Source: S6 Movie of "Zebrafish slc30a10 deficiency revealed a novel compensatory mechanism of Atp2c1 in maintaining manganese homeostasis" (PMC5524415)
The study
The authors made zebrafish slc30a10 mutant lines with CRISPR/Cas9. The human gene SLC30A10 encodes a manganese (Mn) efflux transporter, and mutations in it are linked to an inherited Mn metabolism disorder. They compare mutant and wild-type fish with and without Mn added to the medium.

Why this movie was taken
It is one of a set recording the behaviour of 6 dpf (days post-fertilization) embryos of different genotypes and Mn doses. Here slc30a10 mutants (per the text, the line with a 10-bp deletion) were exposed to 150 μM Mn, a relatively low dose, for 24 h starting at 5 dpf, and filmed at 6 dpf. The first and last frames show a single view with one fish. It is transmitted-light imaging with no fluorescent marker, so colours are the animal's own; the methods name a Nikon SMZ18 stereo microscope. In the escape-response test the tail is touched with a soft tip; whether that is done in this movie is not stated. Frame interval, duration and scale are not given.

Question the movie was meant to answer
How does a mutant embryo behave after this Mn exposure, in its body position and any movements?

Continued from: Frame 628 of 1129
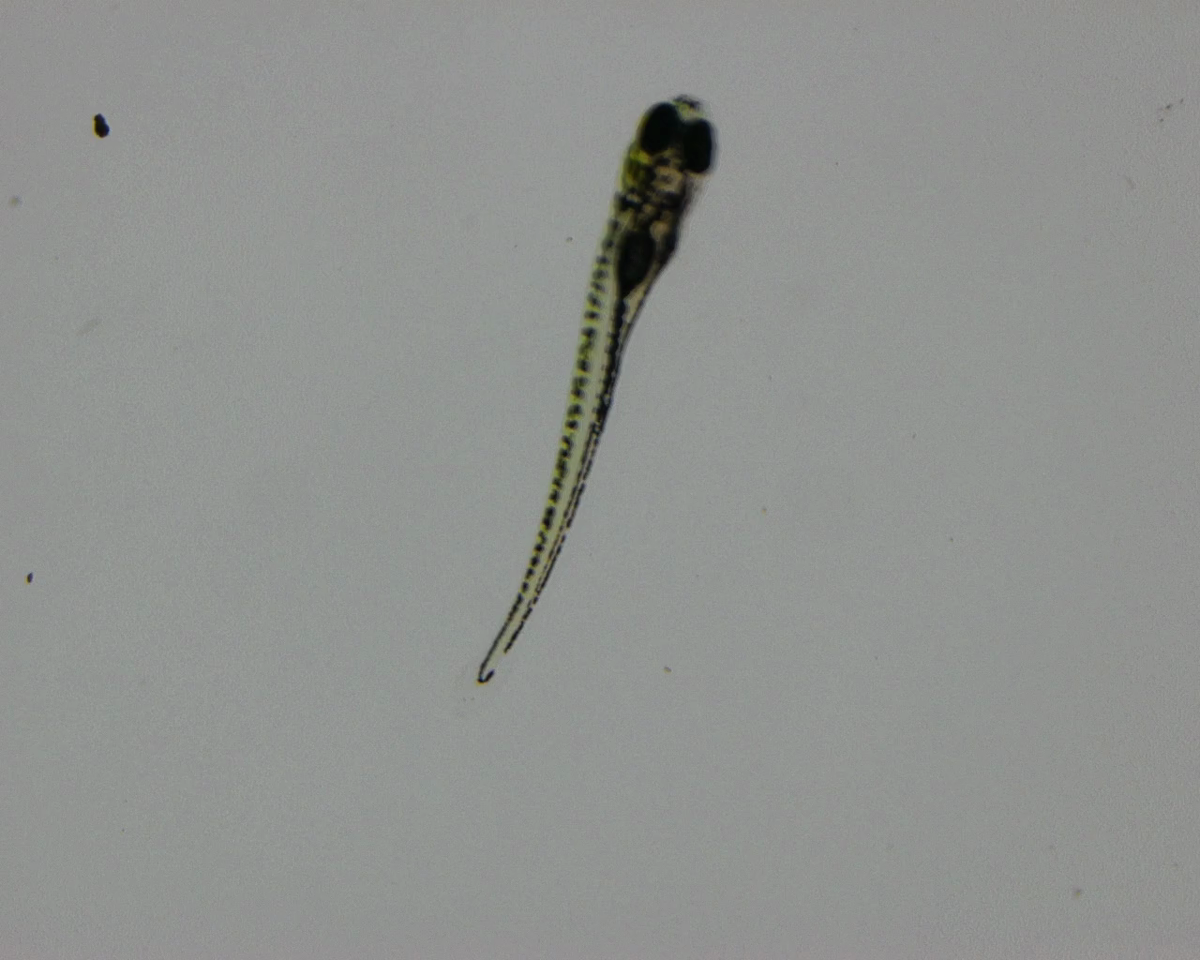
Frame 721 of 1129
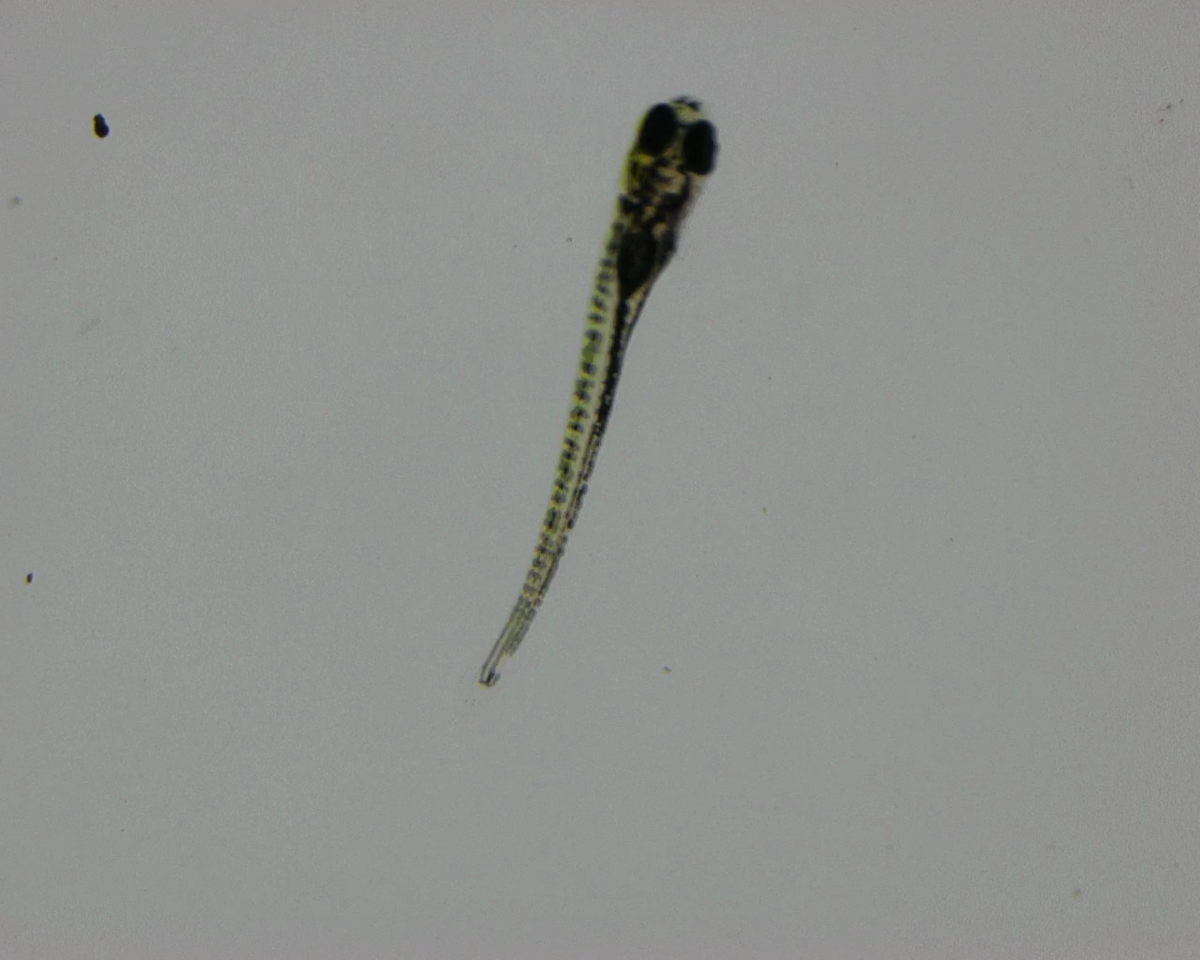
The larva now recruits its tail: at 721 the whole trunk moves, with the tail most affected. The previous twitch had faded by about 659, and the fish rested in its usual tilt through 705. Then the melanophore rows smear and double down to the tail tip, which shifts slightly toward the ventral side, while the eyes stay fairly sharp but sit a little farther apart and the swim bladder edge dims, as in the earlier rolls toward back-up.

This tail involvement makes axial muscle contraction more likely than pectoral fin beats alone, so my earlier emphasis on the front of the body does not fit every event. Spinal motor neurons probably drove a brief tail flick, whose reaction rolled the head and trunk. In this oblique view, left-right bending lies partly in depth, so its strength may be underestimated. No touching tool is visible, and the head stays in place, so whether this begins a swimming bout or ends as another isolated twitch is open.

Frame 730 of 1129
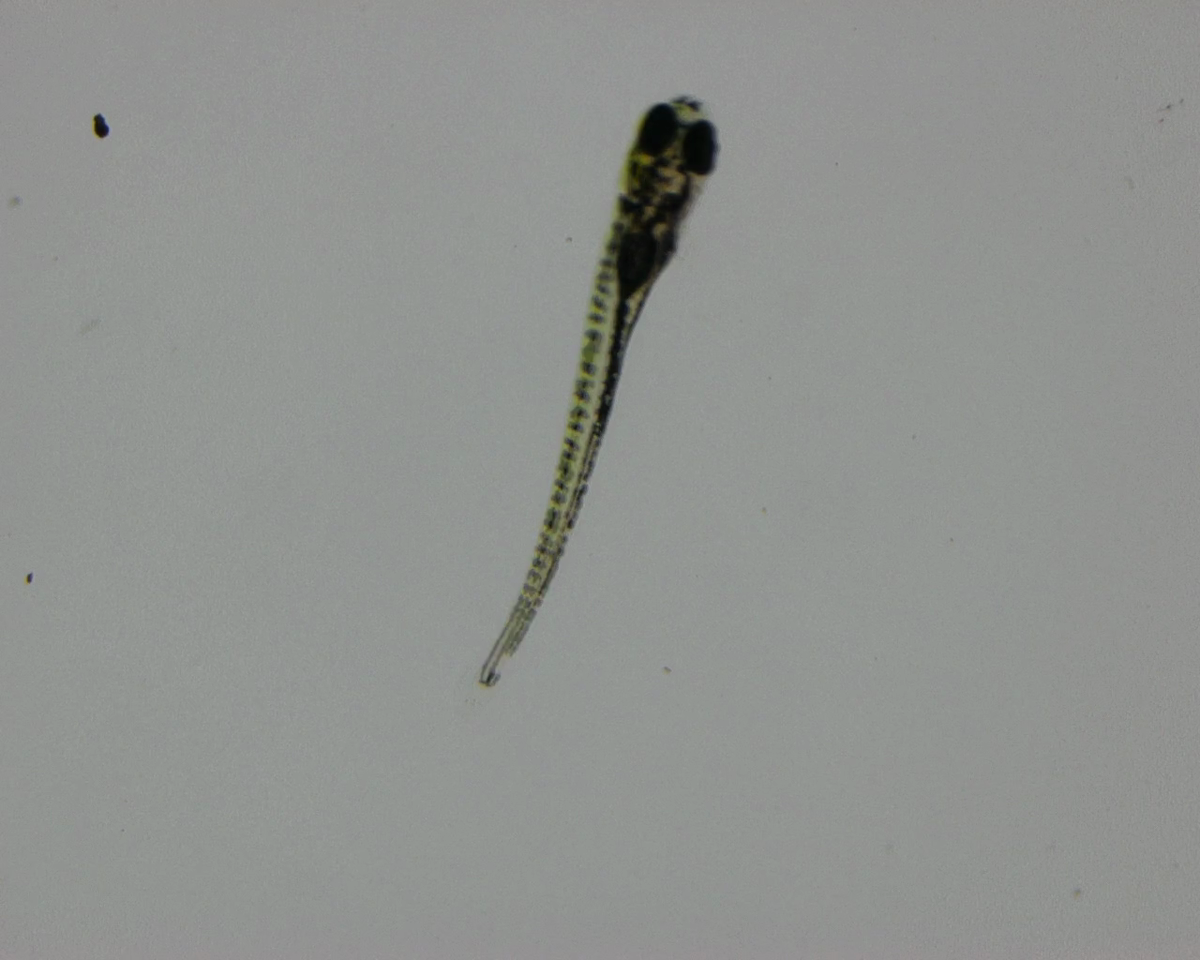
The larva's tail movement cannot be followed further over this short step. From 721 to 730 head, trunk, eyes and tail keep exactly the same places and even the same smear, because the recording is essentially repeating one captured picture. The absence of a reverse bend therefore does not yet argue against a swimming bout, nor does the unchanged tilt show that muscle is holding it.

What this picture does show is a body turned toward back-up, with the eyes wider apart and the swim bladder edge dim, and melanophores smeared or doubled down to the tail tip. The doubling probably mixes the positions before and after the movement, so it supports a rapid displacement of the tail but exaggerates neither stroke in a way that can be measured. A brief axial contraction remains the likeliest cause. A swimming bout would be expected to carry the head forward, which has not happened so far.

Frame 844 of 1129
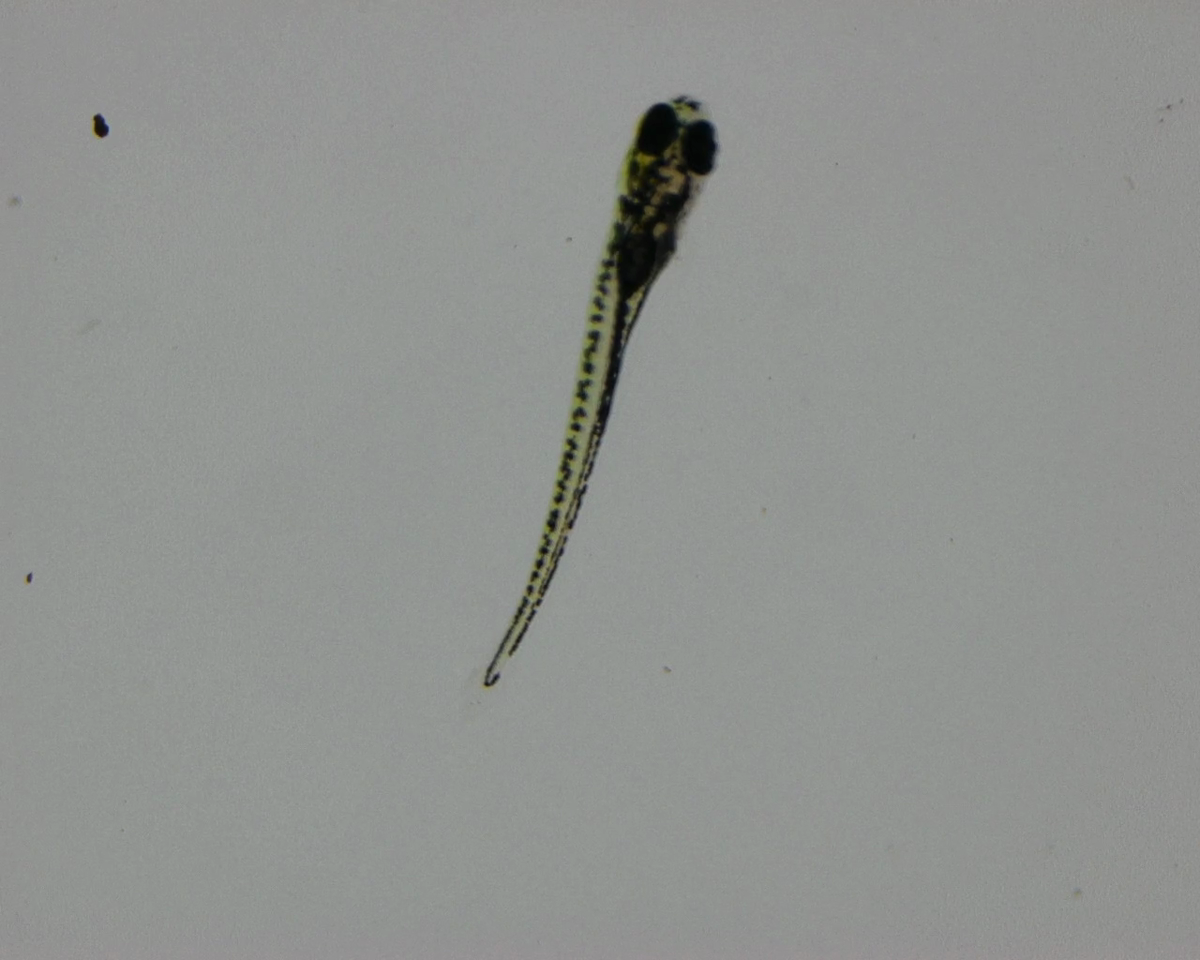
The larva carries its roll on to a more upright posture and, for the first time, holds it for a while. Soon after 730 the dorsal melanophores move farther in from the trunk's edge, the eyes stay widely spaced and the flank covers part of the swim bladder. The angle dips near 741, then creeps up to its highest near 809. The tail tip also shifts slightly toward the ventral side and stays there. By 844 the fish has begun to lean back, but it is still less tilted than in its earlier rests.

The smeared pigment becomes crisp while the new posture remains, so the sharpening shows the fish stopping, not relaxing to its old tilt. Holding for about 100 frames argues against a single twitch followed by passive recoil. Sustained postural muscle tone, or a second stable position of body and tail against gravity and buoyancy, would fit better. Vestibular drive could supply such tone, though it does not bring the fish upright. Head and tail travel too little for a swimming bout.

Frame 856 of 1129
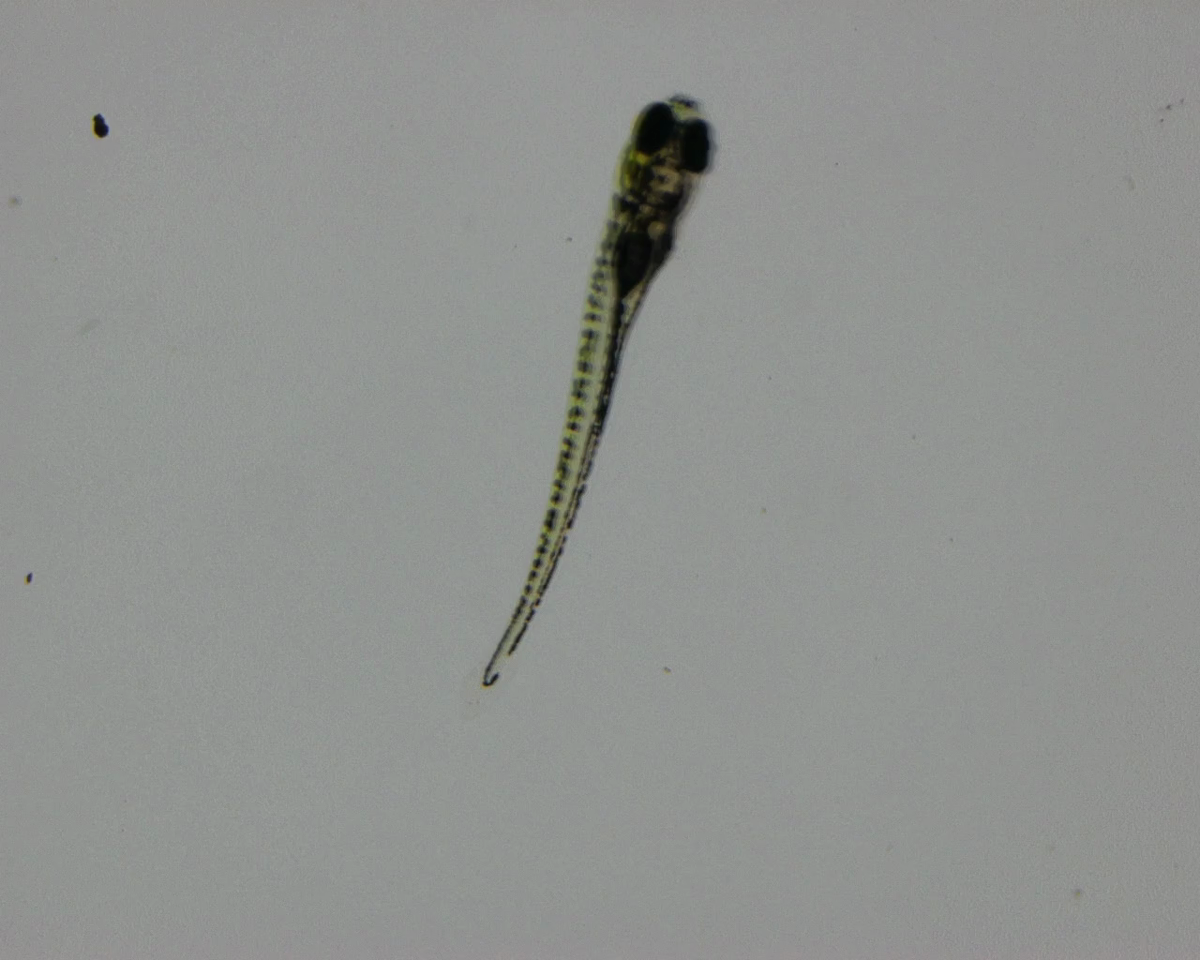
The larva abruptly loses its more upright posture and falls back onto its oblique flank tilt. From the gradual lean seen by 844 it reaches this angle within about one captured picture: at 856 the eyes lie close together again, the head and front trunk have shifted toward the dorsal side, and the swim bladder's oval and pale ventral tissue show more plainly. The eyes, head pigment and dorsal melanophores are smeared across the body axis, and the smear fades toward the tail. The tail tip and nearby particles stay in place.

This resembles the movement at 628, which also turned the fish onto its flank after a raised spell. It is too fast to match the slow sinking after most rolls. The muscle tone that probably held the posture may have let go suddenly, or an opposing twitch may have turned the body down. Water flow is unlikely with still particles. Either way, the larva could hold a partly raised posture but not secure it.

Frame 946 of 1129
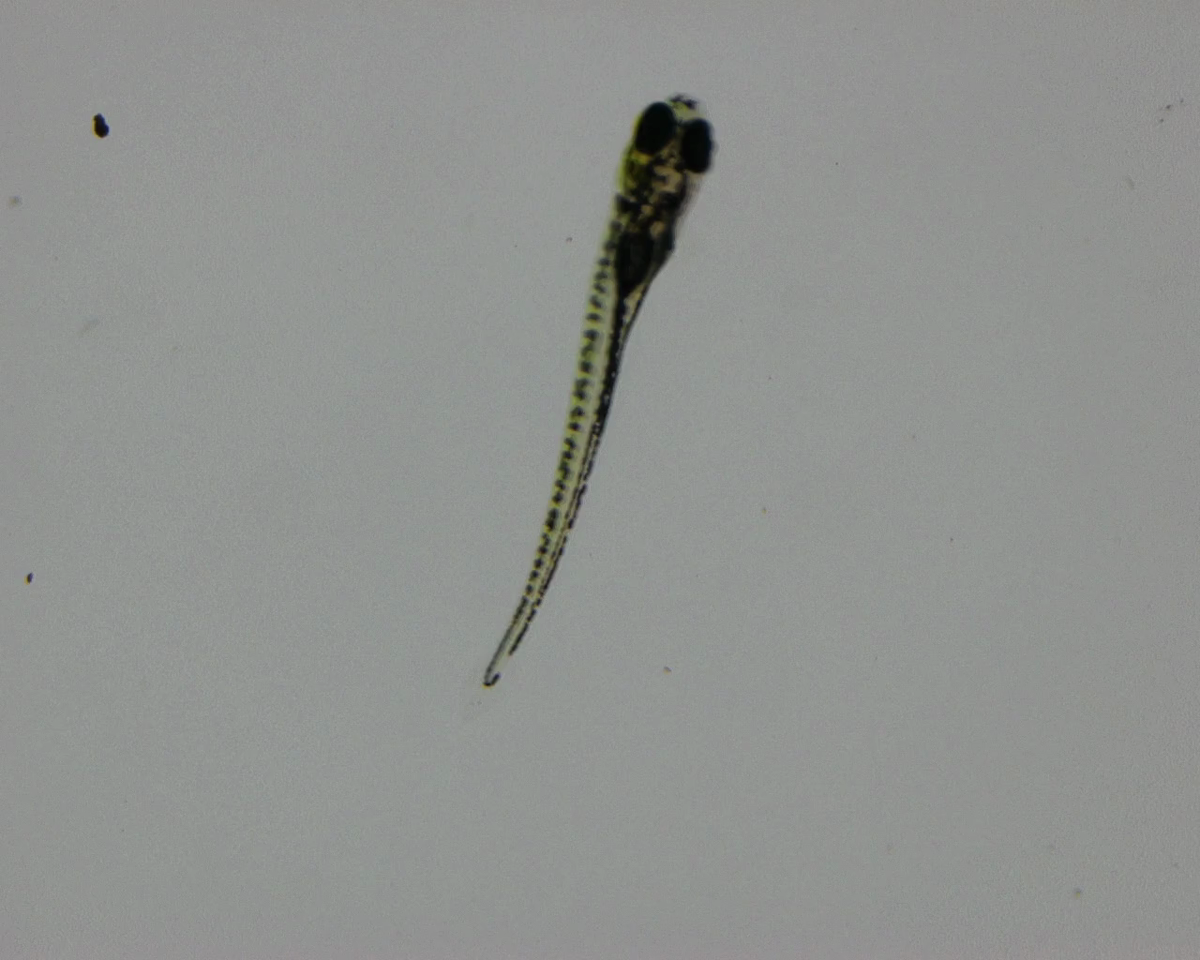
The larva settles fully onto its flank, rests there, and then starts another roll toward back-up. After 856 the head drifts a little farther toward the dorsal side, and from about 867 to 925 the fish lies near its starting tilt with the dorsal melanophores along the trunk's edge and the swim bladder plain. The smear clears over about two captured pictures, probably as the old position fades from the recording, so it says nothing about the speed of the movement.

By 946 the front melanophores blur again, the eyes sit wider apart and the pale ventral tissue is less distinct, suggesting a weak roll toward back-up that began near 935. The tail tip and nearby particles stay nearly put, favouring muscle or fin activity over water flow. The fish therefore still generates tilt-opposing force after losing its raised posture. That could be a renewed vestibular correction or another spontaneous pulse, and muscle weakness could limit either.

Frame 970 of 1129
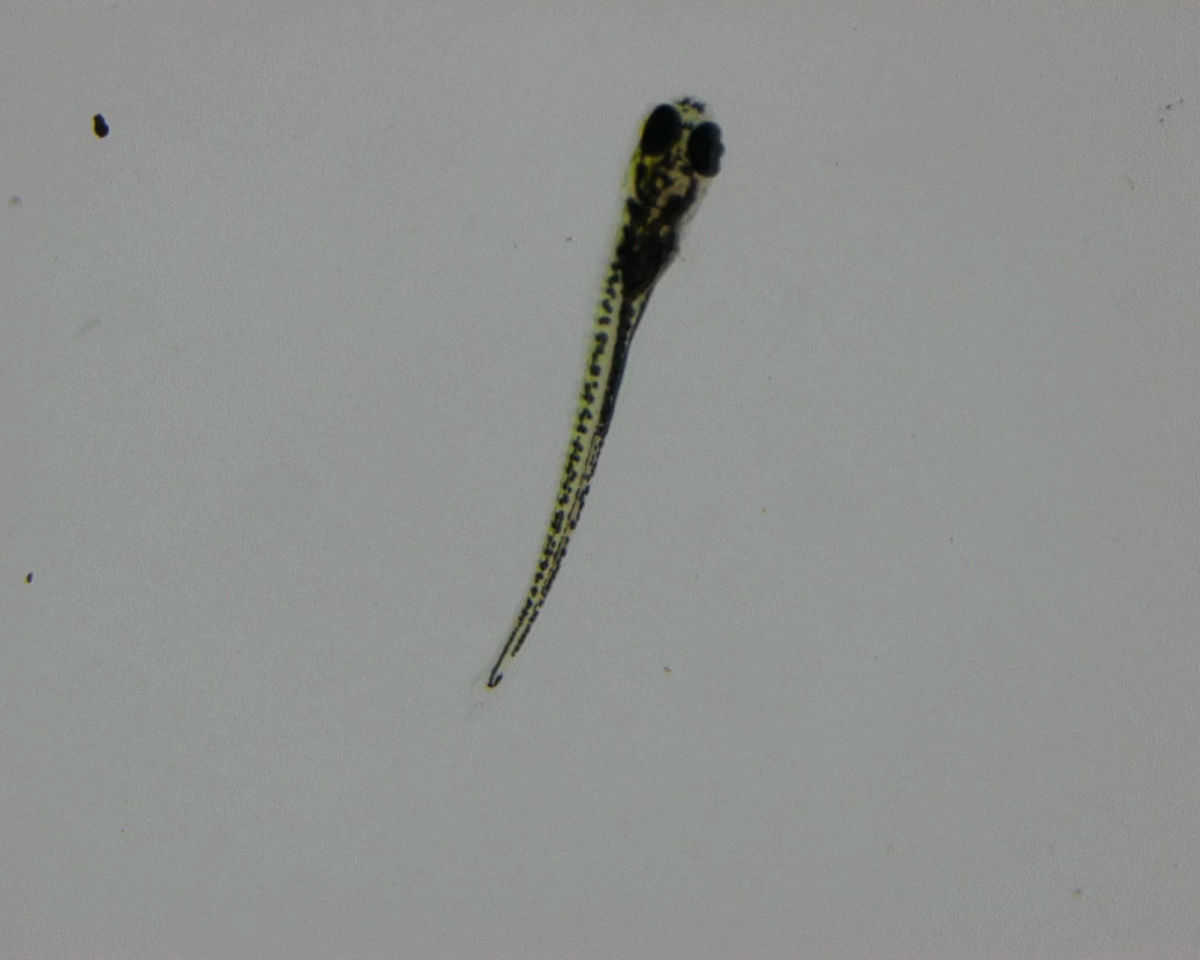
The larva turns the small movement at 946 into a larger roll toward back-up, its clearest so far, but it stops short of upright and does not swim. The dorsal melanophores smear from the front trunk into the tail at 950. By 958 they are sharper and lie farther in from the trunk's edge, the eyes are farther apart, and the flank covers much of the swim bladder. My note at 946 therefore probably caught this roll's onset.

The fish still turns slightly farther between 958 and 970, so the force has not simply ended with the first jerk. The head moves slightly toward the ventral side and the tail tip follows only a little, while particles stay put. That favours axial contraction, perhaps with fin force, over water flow. The direction opposes the tilt, as in the earlier repeated rolls, which suits weak vestibular righting. The movements onto the flank at 628 and 856 show that not all motor output does so, and spontaneous bursts remain possible.

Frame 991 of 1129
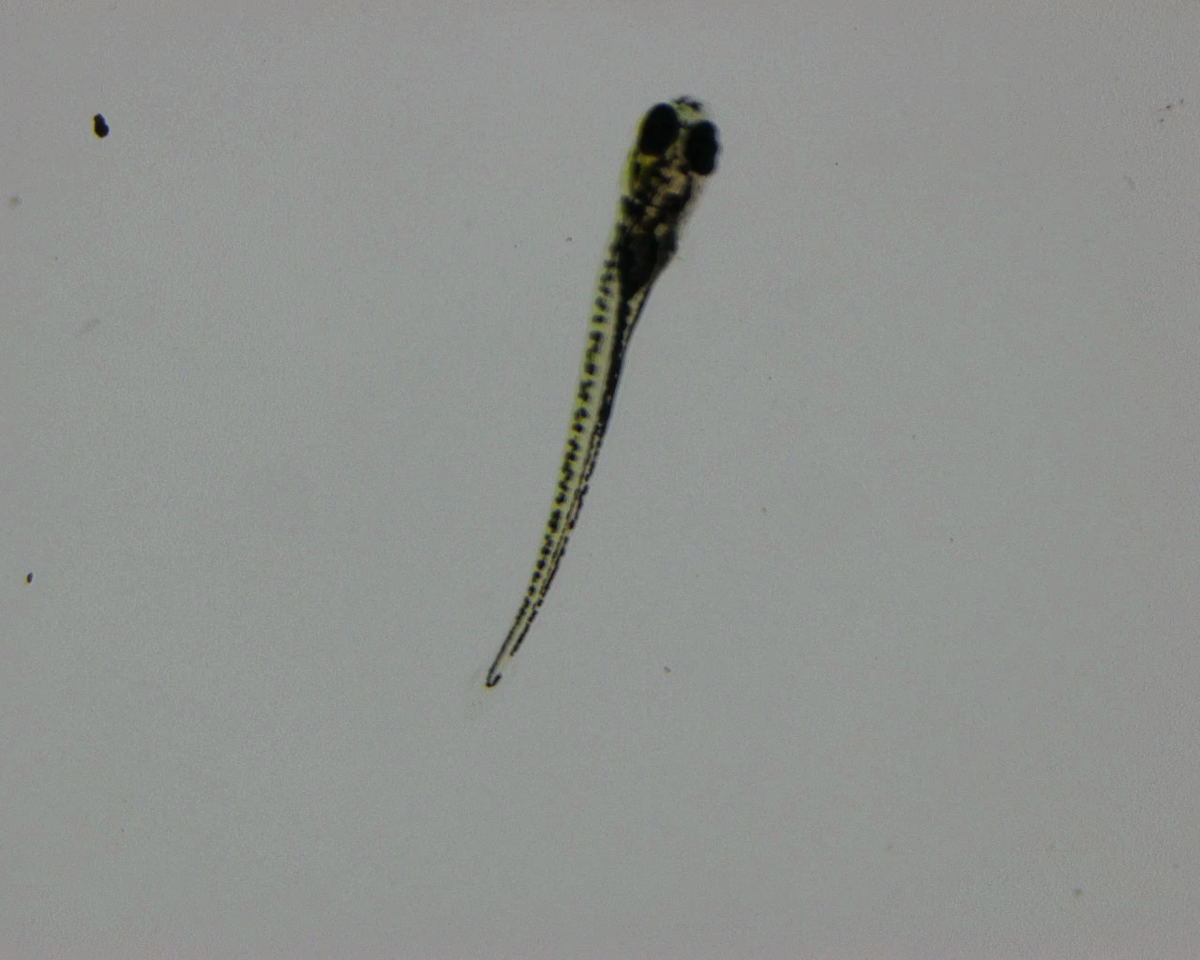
The larva is now sinking back from its clearest recent roll, again without reaching upright or swimming. The descent begins by about 981, when the swim bladder's oval starts to emerge from behind the flank, and by 991 the oval is plainer. Meanwhile the head drifts slightly back toward the dorsal side and the dorsal melanophores move toward the trunk's edge. The fish remains well above its flank rest before 935, and particles stay put.

The return is gradual and shows no reverse twitch, as after the roll at 355. It is unlike the abrupt fall at 856, so the larva probably loses height in two ways: slow settling as tone fades or gravity and buoyancy act against water drag, and sudden drops. Even a larger contraction does not lead to sustained upright control. Weak vestibular drive and weak or quickly fading muscle force would both explain this.

